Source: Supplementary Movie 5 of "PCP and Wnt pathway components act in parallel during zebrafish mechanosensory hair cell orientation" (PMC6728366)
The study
The authors ask how sensory hair cells of the zebrafish lateral line acquire their orientation. The lateral line consists of small skin sensory organs (neuromasts) deposited by migrating groups of cells called primordia, which arise from placodes in the head. The authors compare mutants in planar cell polarity and Wnt pathway genes and look at when and where these genes may act.

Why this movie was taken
It is part of the description of normal early lateral line development. A living, anaesthetised wild-type Tg(cldnb:lynGFP) embryo, about 24 h post fertilization at the start, was filmed by confocal microscopy at 28 °C. The single greyscale channel is membrane-targeted GFP, which outlines lateral line cells, the ear and skin cells. The ear is on the left and posterior is to the right. An arrow marks the D0 placode; primI is labelled at the start. Later arrowheads and text mark other primordia (primII, primD, occipital prim), and an asterisk marks the D1 neuromast. One frame every 5 min; the printed clock runs from 0 to 1615 min. Scale bar 50 µm.

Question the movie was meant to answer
Where do the later lateral line primordia and the D1 neuromast come from, and how do their cells behave over time?

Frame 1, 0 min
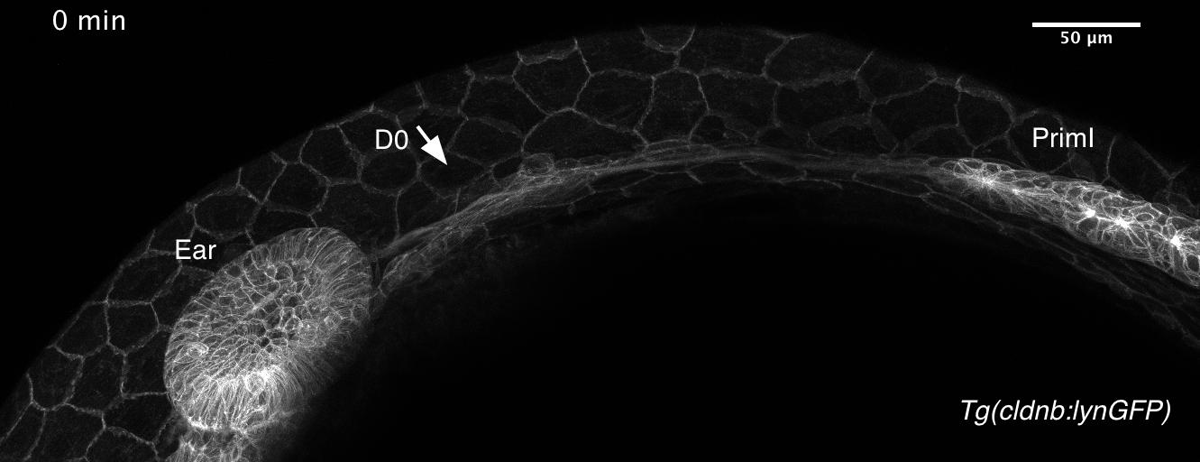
The posterior lateral line is built by groups of cells that leave placodes behind the ear, crawl under the skin and deposit neuromasts, the organs whose hair cells detect water flow. From other work, primI migrates first along the trunk, with chemokine signalling guiding it and Wnt and FGF signalling organising its leading and trailing regions. Later primordia follow, and the hair cells they produce can have a different orientation from those of primI. The movie asks where these later groups and D1 arise, which matters for when and where Wnt and planar polarity genes could act.

At about 24 h post fertilization, primI has already left the ear region and is migrating down the trunk as a compact, strongly lynGFP-positive column. Its bright foci, with membranes converging on them, are the constricted apices of rosettes, the future neuromasts. A thin strand links it back toward the ear, probably trailing lateral line cells and possibly nerve-associated membrane. The ear is a closed vesicle of tall, radially arranged epithelial cells, and large, flat polygonal skin cells cover the embryo. At D0, small, weakly labelled cells form a spindle-shaped streak along the strand: a placodal cell group is already there, but it is not a compact primordium.

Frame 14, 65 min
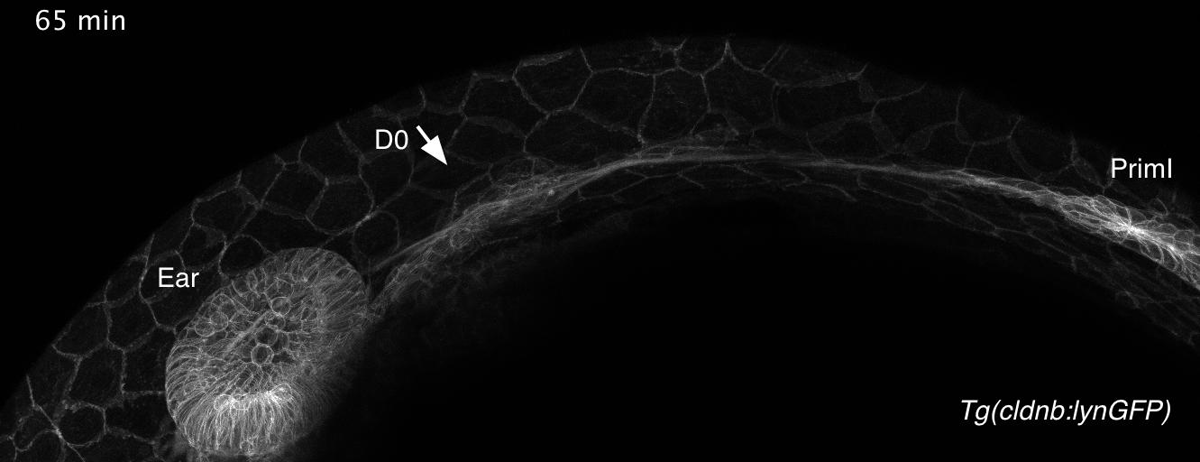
PrimI keeps migrating tailward as a cohesive epithelial group. Its rearmost rosette travels about 70 µm in 65 min at a fairly steady pace, carrying its converging apices with it, so it has not yet been deposited as a neuromast. The rosettes ahead of it leave the field, and two neighbouring foci come together into one within the first 20 min, probably as their apical constrictions consolidate. Behind the last rosette, cells stretch into a thin, lengthening file, the form expected of future interneuromast cells.

Large, round cells appear transiently in primI around 30–45 min and in the ear epithelium. They are probably rounding for mitosis, although I cannot follow daughters.

Near D0, the spindle-shaped streak of small cells becomes slightly more distinct but does not travel, so the placodal group stays behind as primI leaves.

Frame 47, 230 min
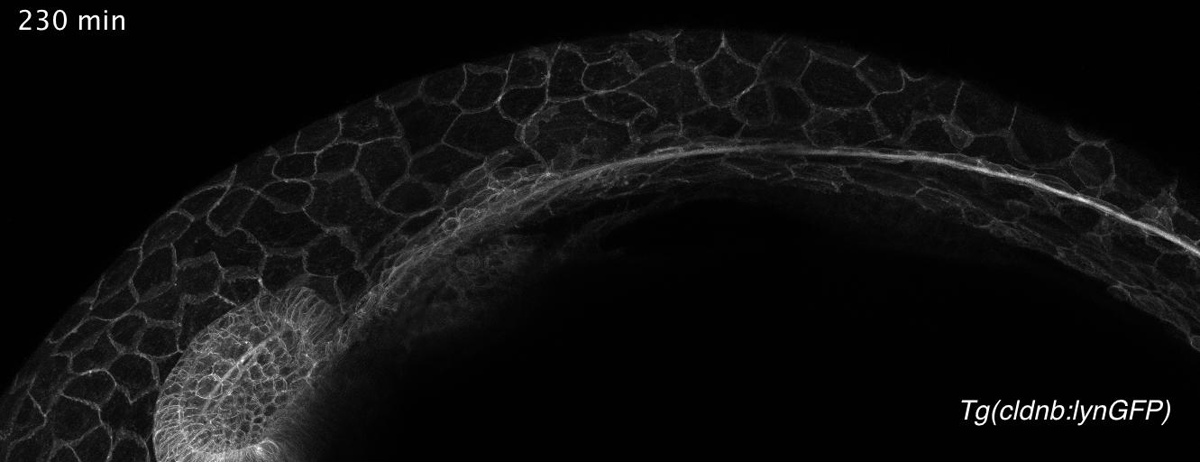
PrimI completes its exit from this region without leaving a rosette behind: its last rosette reaches the field edge at about 105 min and the remaining dense tail passes by about 150 min. The cells trailing it, still a loose sheaf at 65 min, draw together into one thin, strongly lynGFP-positive line. These are probably interneuromast precursors stretching and aligning along the lateral line nerve, whose pioneer axons are known to be guided by primI (PMC6718271). Packed membranes could explain the brightness without increased reporter expression.

The D0 group stays behind. Its streak loosens into a broader, dim band in which small individual cell outlines become easier to see, reaching back toward the ear. Large round cells stand out along it near 145 min and again by 230 min, so placodal cells are probably multiplying as well as rearranging, but no compact primordium or directed migration is evident yet.

In the ear, large rounded cells keep appearing and disappearing, consistent with continuing divisions. A central linear seam sharpens, perhaps apical membranes lining a narrow lumen.

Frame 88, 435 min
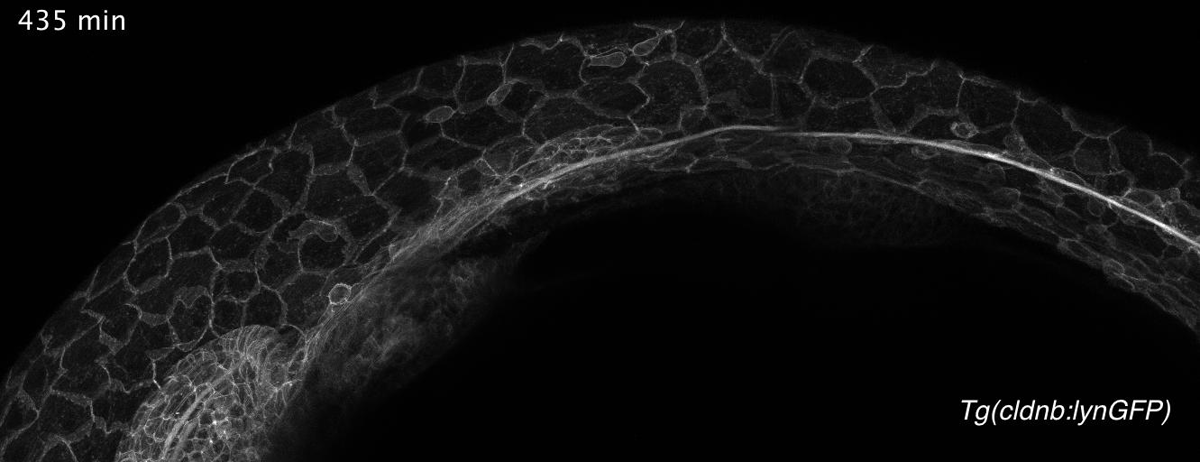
The D0 group is consolidating, while still showing no clear departure along the trunk. Its small cells, loosely spread at 230 min, form a denser, better outlined patch just dorsal to the lateral line strand by 435 min, with elongated cells continuing back toward the ear. A cell at its dorsal margin rounds at about 300 min and gives two small round cells by 310 min, and another rounds near 365–370 min, so proliferation probably contributes. This is probably a placode gathering cells before releasing later groups. The strand also becomes crisper toward the ear, consistent with membranes aligning along the nerve.

Small motile cells are spreading among the large skin cells. One at the D0 margin puts out fine protrusions at about 335 min, crawls dorsally between and under the flat cells, rounds by 385–395 min and divides at about 405 min; its daughters elongate and separate by 435 min. Another such cell divides farther dorsally. They behave as invading, proliferating cells rather than as the flat covering cells, though whether the first came from D0 or only bordered it is unclear.

By 435 min a cell also rounds against the strand near the ear.

In the ear, the central seam resolves into two parallel lines, perhaps opposing apical surfaces separating as the lumen opens, though a changing viewing angle could contribute as the ear shifts out of the field.

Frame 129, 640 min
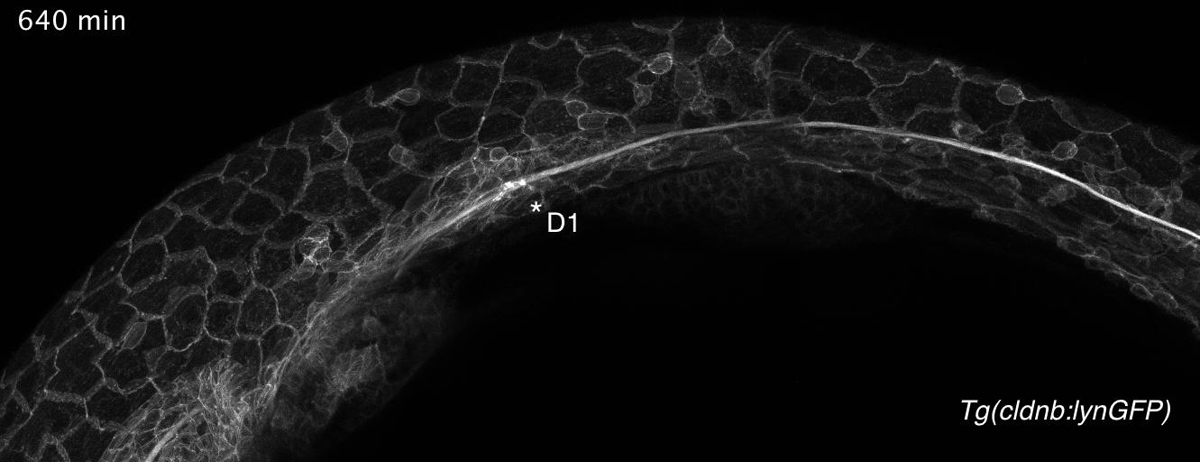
The D0 region is producing its first organ: D1 appears within the D0 cell group, against the lateral line strand. Weak membrane foci may be present by 570 min, a cluster is clear by 605, and by 640 it is compact and intensely lynGFP-positive, probably because placodal cells are constricting their apices into a rosette. PrimI left no rosette here and no migrating group arrives, so a local D0 origin is likely, although trailing primI cells could contribute. The D0 cells around it are dividing: round cells become pairs at about 520–535, 560–570 and 635–640 min.

Nearer the ear, a second small group starts even earlier. The cell that rounded against the strand divides at 445 min; its daughters stay side by side, neighbours join them by about 475 min, and one of these rounds in turn. By 515 min the cells form a short chain leading away from the strand, and by 570 min they meet at bright shared membranes. At 640 min the group lies farther from the strand and its membranes converge tightly. Division and recruitment along the strand therefore both probably build it. It could be another nascent primordium or neuromast; its fate is still unclear.

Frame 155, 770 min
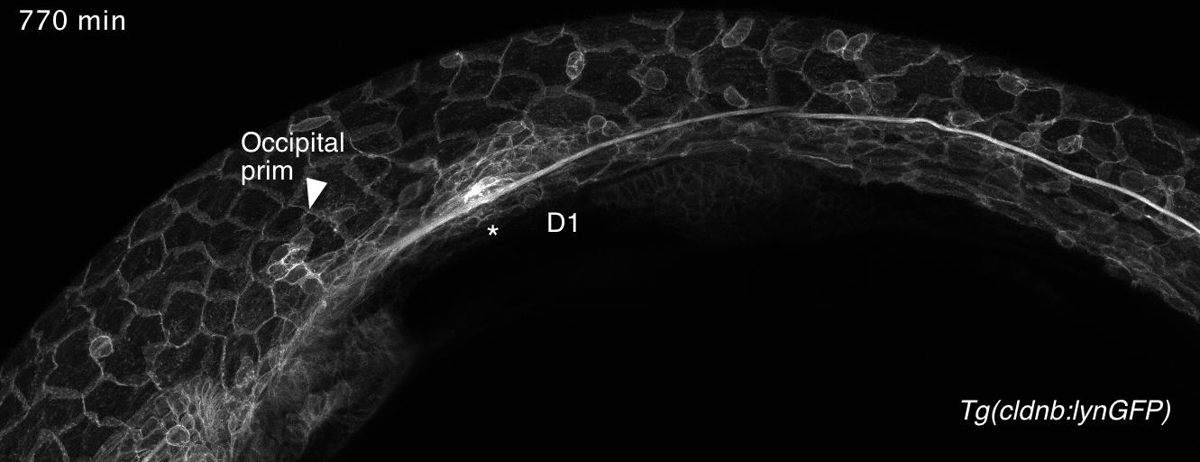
The small group nearer the ear is now identified as the occipital primordium, which settles the fate I left open, and it is mainly growing, with a headward shift of only about 8 µm. Its compact cluster keeps strongly lynGFP-positive contacts through 685 min. By 705 min, bright contacts also outline cells between the cluster and the strand, and by 725–770 min these form a branched chain of cells linking the two. Cells may be joining from the strand-side placodal tissue, or cells already there may be tightening their junctions; division could add more. The contacts do not meet at one focus, so a mature rosette is not evident.

D1 matures: its few foci enlarge into a dense, bright patch, mostly after 685 min, probably as more cells pack and constrict their apices. It slides about 15 µm headward beneath skin cells that stay almost still. Deeper tissue also shifts headward, so D1 may be carried rather than migrating. Just dorsal and tailward of D1, D0 cells become more crowded and better outlined, possibly a reserve for a later primordium, though none departs.

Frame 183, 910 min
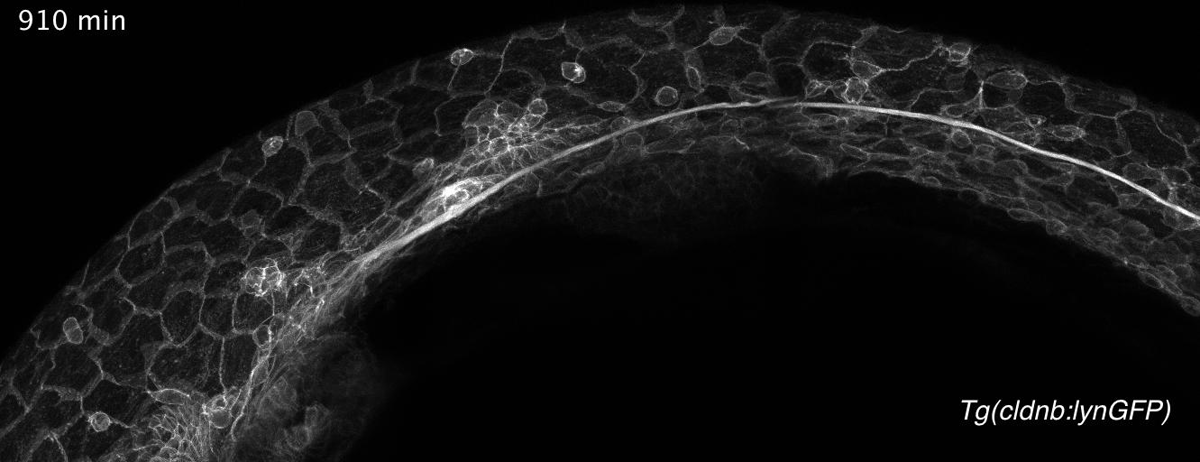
The D0 reserve is now organising into a distinct cell group, probably the start of a later primordium. Its small cells, dorsal and tailward of D1, gain strongly lynGFP-positive contacts, most clearly from 865 min. By 910 min they form a dense cluster with several bright foci and thin membranes fanning tailward. D1 slides another 13 µm or so headward under stationary skin, probably with the deeper tissue, yet this cluster keeps its place under the skin and bulges dorsally, so its cells are moving away from D1 or being added at the far edge. Rounded cells there suggest division, though some may be skin.

D1 stays against the strand. A large outlined cell stands out within it at 815 min, and by 910 min the dense patch has become an oval of resolvable cells, consistent with a maturing neuromast.

The occipital primordium compacts while edging headward by about the same distance as D1: its branched chain reorganises by 840 min into a mesh of small cells with bright contacts. Smaller, brighter cells remain toward the strand, so it may not have fully separated from its probable source.

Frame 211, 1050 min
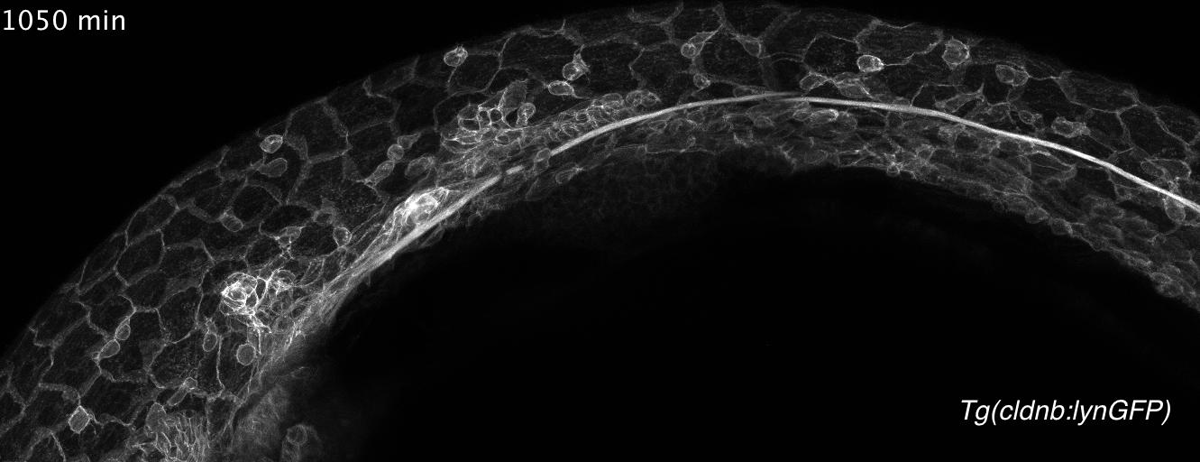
The D0 reserve is beginning to send cells along the trunk, its first clear directed extension. Its small cells string out tailward along the dorsal edge of the strand. From about 980 min they form a tapering tongue, and by 1050 min a file of outlined cells extends well past the original cluster, against the slight headward drift of the deeper tissue. A second, dorsal subgroup with bright lynGFP-positive contacts stays behind, so the reserve may be splitting into two primordia, probably primII along the strand and primD dorsally. A rounded cell in the dorsal group at 980 min suggests that division adds cells.

D1 remains against the strand, sliding about 16 µm farther headward, while the tongue extends away from it. A large round cell stands out inside it at 1005 min, possibly a dividing progenitor, though I cannot follow daughters.

The occipital primordium is probably recruiting cells. Between about 985 and 1045 min, strongly outlined cells in a file beside the headward end of the strand appear to move up and merge into the base of the group, which gains larger, brighter cells. A trail still links it toward the strand, so it has not clearly separated.

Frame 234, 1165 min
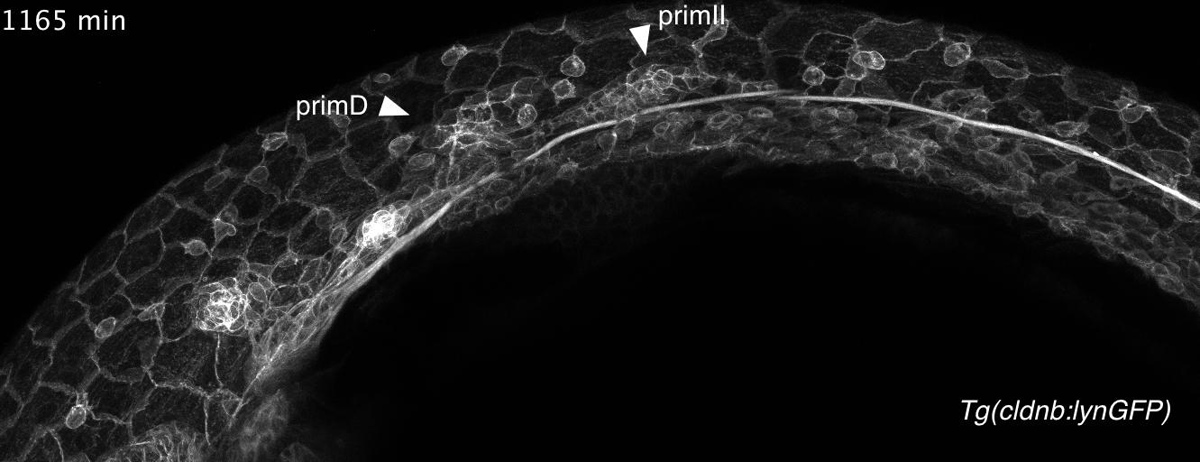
The D0 reserve has now split into two primordia, and the labels support my earlier guess: primII runs along the strand and primD lies dorsally and headward. PrimII advances slowly tailward against the headward tissue drift, and by 1165 min its loose tongue has gathered into a thicker group with bright membrane foci, probably early rosettes. Thin, sparsely outlined cells still join it to primD. PrimD stays behind, but its scattered cells draw toward a bright focus by 1145–1165 min, suggesting that it is assembling while primII leaves. From about 1145 min a thin process, some 20 µm long, runs from this focus down to the strand just tailward of D1; it could be a lateral line axon reaching primD or a stretched cell.

D1 becomes a compact rounded knot of converging membranes, consistent with rosette tightening. It also shifts about 20 µm headward past the nearly stationary skin and closes on the occipital group, so drift may not explain all its movement; active migration is possible.

The occipital primordium rounds up too. Its bright branches toward the strand retract or lose their strong contacts, leaving only dim cells between, so it is probably separating from its source.

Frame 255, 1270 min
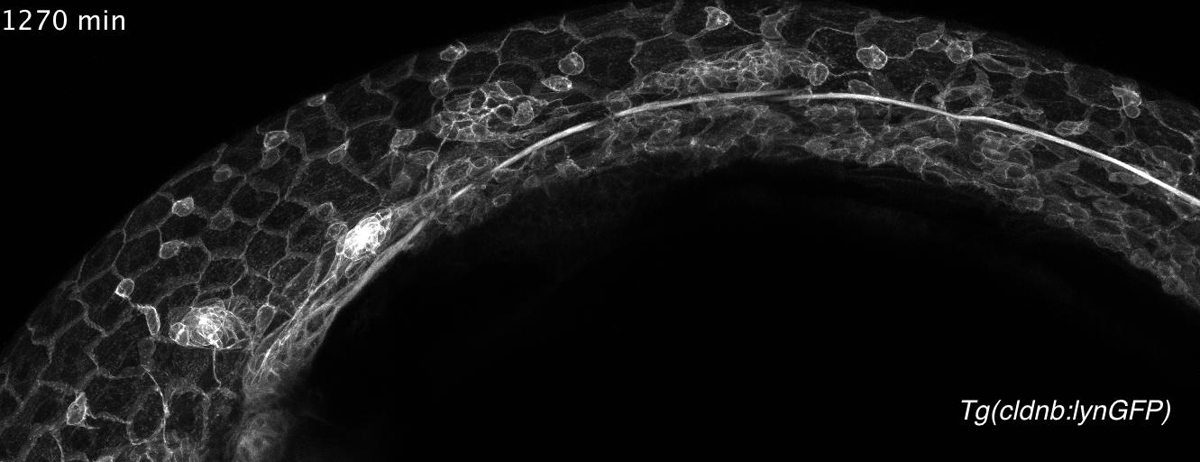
PrimII is now clearly migrating away from primD, so the split has become a physical departure. Its group stretches along the strand and its front advances steadily tailward through nearly stationary skin, while the gap behind it widens and the cells bridging it become sparse. PrimD stays behind: the focus its cells were drawing toward does not tighten but opens into a broader mesh of well-outlined cells, so it is probably still assembling. Its process to the strand persists and lengthens a little, and paired round cells at its upper end near 1205 min suggest a division there.

The occipital primordium is proliferating and reorganising. A large cell at its headward edge is fully round at 1240–1245 min and is replaced by two smaller round cells at 1250 min, a likely division. Its membranes converge on a central focus from about 1200 min, suggesting rosette formation, and the group flattens into an oval as it shifts headward and ventrally. By 1245–1270 min a fine curved process runs from its base toward the strand.

D1 also shifts headward relative to the skin until about 1250 min, then nearly stops. Elongated cells trail from its headward side, which supports active movement, though tension from deeper tissue could also pull it.

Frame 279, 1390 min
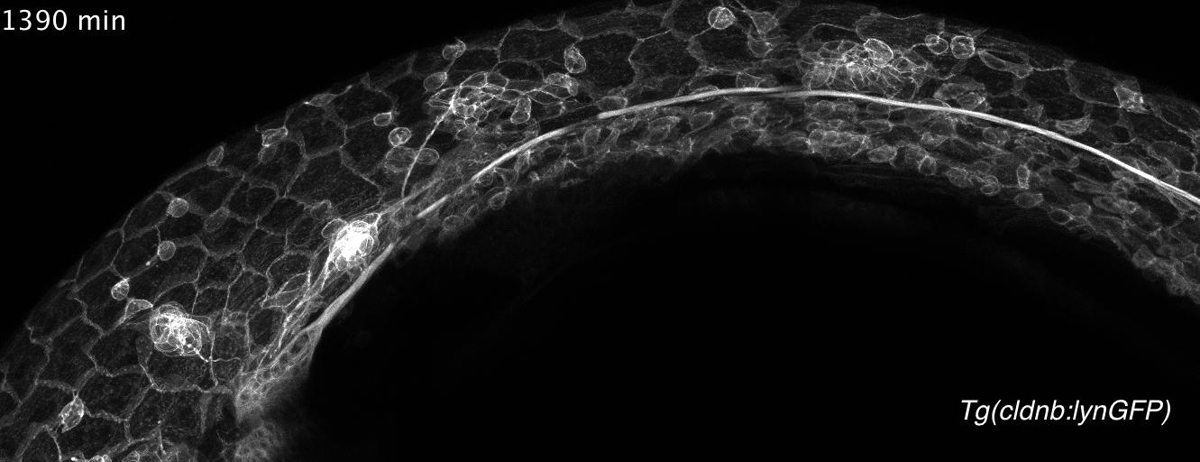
PrimII is compacting as it migrates: its rear advances faster than its front, so the long group of 1270 min gathers into a shorter cluster tailward, passing beneath nearly stationary skin cells. By 1350–1390 min its membranes fan from a shared region, suggesting coordinated apical constriction into a rosette. It has not left a neuromast.

PrimD remains in place as an irregular mesh. The process between it and the strand becomes brighter and nearly straight, reaching about 50 µm by 1390 min as its foot stays near D1. Its persistence and lengthening favour a lateral line axon innervating primD, though a stretched cell is possible.

The occipital group moves headward and rounds up from an oval. It transiently trails faint, thin cells around 1330–1370 min, while the process at its base, which curves toward the strand, lengthens behind it, probably an axon moving with it.

D1 shifts only slightly and becomes a dense knot ringed by outlined cells. Its elongated headward cells stay attached, consistent with a rosette settling into a neuromast. Beside it, the headward base of the strand broadens from about 1300 min into a fan containing rounded cell outlines, probably the lateral line ganglion, and by 1390 min a gap begins to open between this fan and the D1 cells.

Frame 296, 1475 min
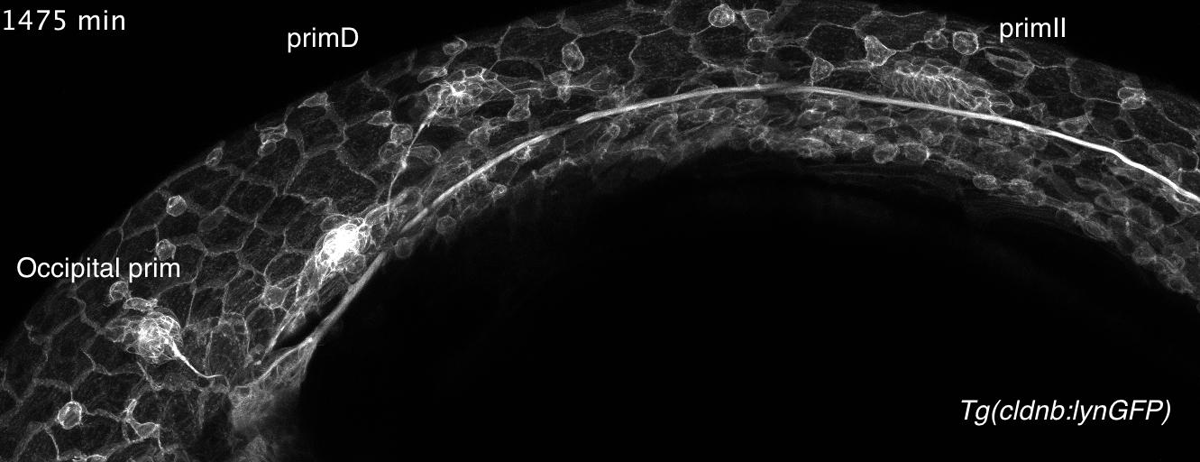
PrimD is now gathering around the point where the thin process meets it. Its open mesh contracts toward the headward end, mostly after 1445 min, leaving a compact cluster with a bright membrane focus and only sparse cells on the tailward side. The process persists and thickens, which favours an axon or axon bundle over a briefly stretched cell. The focus suggests a new attempt at rosette assembly, since the earlier one reopened.

PrimII keeps advancing along the strand at about 25–30 µm per hour, but its fan of converging membranes gives way to rows of small cells in a smoother, elongated group. The rosette I inferred was therefore probably transient or incomplete. No neuromast is left behind.

The occipital group continues headward. Its trailing process changes from wavy to a thicker, tapered cable, probably axons gathering or pulled taut, and by 1445 min its far end runs to the edge of the probable ganglion. Large rounded cells stand out at the group's edges around 1460 min, then finer outlines replace them, possibly reflecting division.

D1 stays almost in place, with its headward cells still attached, consistent with a settled neuromast. A dark gap widens between these cells and the nerve with its ganglion, so D1 is held with the skin while the deeper tissue separates from it.

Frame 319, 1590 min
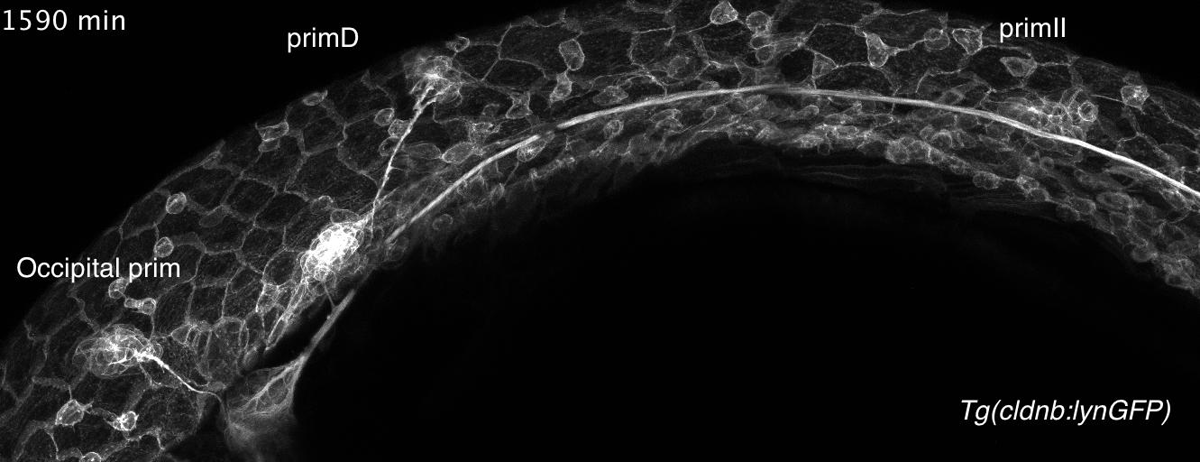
The migrating groups now seem to be towing their nerves with them. The occipital primordium keeps moving headward through nearly stationary skin, flattening from a ball into an oval. Its process lengthens, straightens and branches among its cells, while its other end stays near the fan-shaped tissue at the base of the strand. Converging fibres and rounded outlines in that tissue become sharper from about 1530 min, supporting its identity as the lateral line ganglion, though the changing view may help reveal it. This strengthens the axon interpretation.

PrimD also moves, about 14 µm dorsally and headward, losing the thin cells on its tailward side. From about 1560 min its membranes converge on one bright focus, a likely rosette, and the end of its process forks among its cells, as axons entering the group would. PrimD is therefore assembling and travelling at once.

D1 barely shifts. A fine branch spanning the gap from D1 to the nerve is visible from about 1515–1535 min, possibly its own innervation, as would suit a settled neuromast.

PrimII continues tailward along the strand, front and rear both advancing, with no neuromast deposited. A large round cell at its front at 1590 min may be entering division.

